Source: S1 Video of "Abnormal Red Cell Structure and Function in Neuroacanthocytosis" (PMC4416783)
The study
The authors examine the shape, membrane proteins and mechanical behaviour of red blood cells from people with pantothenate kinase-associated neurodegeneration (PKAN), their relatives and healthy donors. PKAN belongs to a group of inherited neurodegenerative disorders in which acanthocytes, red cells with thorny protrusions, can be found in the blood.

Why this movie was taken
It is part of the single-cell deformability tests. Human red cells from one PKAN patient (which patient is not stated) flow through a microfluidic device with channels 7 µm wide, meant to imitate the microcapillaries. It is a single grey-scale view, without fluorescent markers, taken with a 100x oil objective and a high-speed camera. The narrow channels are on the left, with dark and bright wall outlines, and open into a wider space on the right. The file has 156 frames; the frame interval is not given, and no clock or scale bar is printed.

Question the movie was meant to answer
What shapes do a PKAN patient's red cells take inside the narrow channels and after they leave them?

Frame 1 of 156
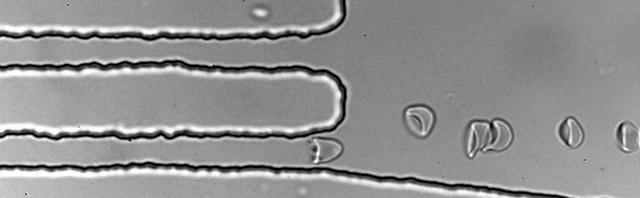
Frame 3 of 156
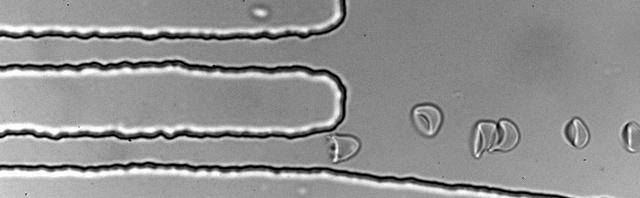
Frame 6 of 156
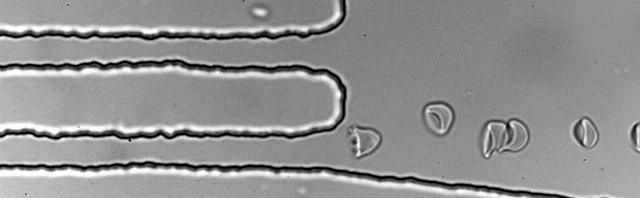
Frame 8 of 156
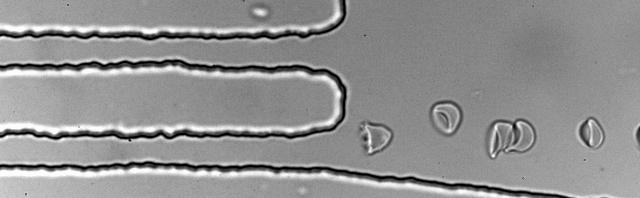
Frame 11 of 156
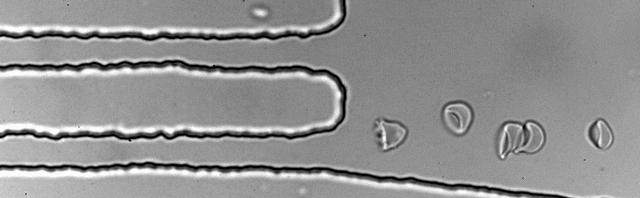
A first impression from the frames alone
Spiky cells look smooth-nosed in the channel and show front points only after exit, later than the widening at the mouth. In the frames, all three cells have points at the trailing edge but a mostly smooth nose inside the channel or at its mouth. They widen within a few frames of exit, while front points appear about 15-50 frames later without wall contact and with nearly constant length and width. This suggests two recovery steps: fast release of the fold, then slower return of small-scale membrane relief. It is known that the spectrin skeleton stores shear strain and bilayer curvature preference drives spicules. Inference: membrane tension at the front flattens spicules, so shapes scored inside a narrow channel would undercount spiky cells.

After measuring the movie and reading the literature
Spiky red cells regain front points after exit
In two of three thorny red cells seen leaving 7 µm channels, the nose was smooth while the back kept its points, and the front points came back gradually after exit, over roughly the time smooth cells took to lose their fold.

What cannot be decided comes first. Membrane tension, 3D shape and the effect of pressure were not measured, and one of three rough cells argues against my reading.

In this recording thorny red cells from a PKAN patient leave 7 µm channels. In 2 of 3 rough cells that exit (A and C) the trailing edge is pointed, the nose smooth, and points then appear on the front in open space. A is already at the mouth when the film starts, so only C shows a smooth nose deep inside a channel. The third, B, is weak: dark marks sit near its nose in the channel, one mark slides about 2 µm forward later, and its front outline barely separates from a smooth cell.

The return of front relief is a ramp. A rises from 58 to 170 nm by 43 frames after exit and C from 30 to 170 nm by 48 frames, with half-rise near 23 and 28; a smooth cell stays near 30 nm. Focus is stable and no frames repeat. Width settles earlier, in about 7-11 frames.

The first reader took early widening for release of the fold. That does not hold: the crease remains visible for at least 40 frames after exit in 2 of 2 smooth cells. Interior similarity to the final image reaches one half at 18 and 33 frames in those two, and at 41 in A and B, with turning allowed. C goes the other way: half at 3 frames, long before its front points. Its score starts high and reaches 0.8 only at 28, but C alone fits two steps. The clock also moves with the chosen reference image. One slow relaxation towards a thorny resting shape is still the simplest account, at 0.55. Slowing flow over the first 30 frames, and turning in B, probably contribute.

The source paper already says acanthocytes show only minor irregularities in the channels and 'immediately' regain their thorns, which covers the undercounting point. Its Fig 4A shows what that word hides: a smooth nose to 6 ms, an angular front at 15 ms, an irregular one by 30 ms, while control cells lose their fold lines between 15 and 30 ms. The paper describing the device gives at most 40 ms for normal cells. The frame interval here is unstated; I infer 0.4-0.8 ms.

What is left as new is the front-versus-rear timing in two cells, a refinement of the authors' own result. Many cells at several pressures, with 3D imaging at the exit, would test it.

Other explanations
(a) Two steps, fast fold release then slow relief (first reader). For: width settles in about 7-11 frames; C's interior is early. Against: crease persists in 2 of 2 smooth cells, and A and B interiors are slow. 1 of 3 rough cells fits. 0.2.
(b) Projection: standing spicules turned into profile. For: B's nose spots are visible in the channel and its rear-upper spot moves about 9.5 px (2 µm) forward, f84-150; best in-plane turn for B is 10-30°. Against: A and C grow points on a smooth rim with best turns mostly 0-10° (up to 20° in A, where the match is poor). Out-of-plane turning is untested. Fits 1 of 3. 0.15.
(c) Decaying flow stress sets the time. For: A slows from 1.12 to 0.74 µm/frame over f1-32. Against: A's relief rises to t of about 43, with speed within about 10% of final. Needs a pressure series, not available. 0.08 as sole cause; probably contributes.
(d) Focus or contour artefact. Against: stable focus, flat smooth control. 0.02.

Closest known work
Nearest: PMC4416783 (source, opened): same masking and recovery. Left as new: only the frame-by-frame front versus rear timing in 2 of 3 cells.
PMC4176636 (device paper, opened): same 7 µm device, bullet shapes, relaxation within at most 40 ms; the passages read do not follow spicules.
PMC9013823 (passages opened): chorea-acanthocytosis acanthocytes less likely to deform in 10 µm channels; no exit recovery in the passages read.
PMC9132841 (passages opened): simulated echinocyte III whose spicules are still there after deformation, unlike the smooth nose here.
PMC8303182 (passages opened): reversible shape change in post arrays, recovery tens of ms to seconds; no echinocytes observed.
PMC3789665 (passages opened): acanthocyte membrane properties, no flow result in the passages read.

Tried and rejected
Box sizes from median-background segmentation merge with walls and other cells in the channel; used only where the area is plausible. A first full outline gave a false jump in C, a false width fall in A, and failed on S2's reversed contrast; replaced by a front-only contour. Contours inside the channel are contaminated (B 150, C 199 nm at t=-6); a narrow arc did not cure this. The leading cell of the touching pair (half at t=9) was not used: its neighbour fills part of the mask and its exit was not clean. Spot tracking in B also picks up rim shadow; only spots seen by eye in checks were used. Six searches found no paper on front versus rear spicule recovery; two more (18, 19) found the device paper. Absence from title and abstract search is weak evidence.

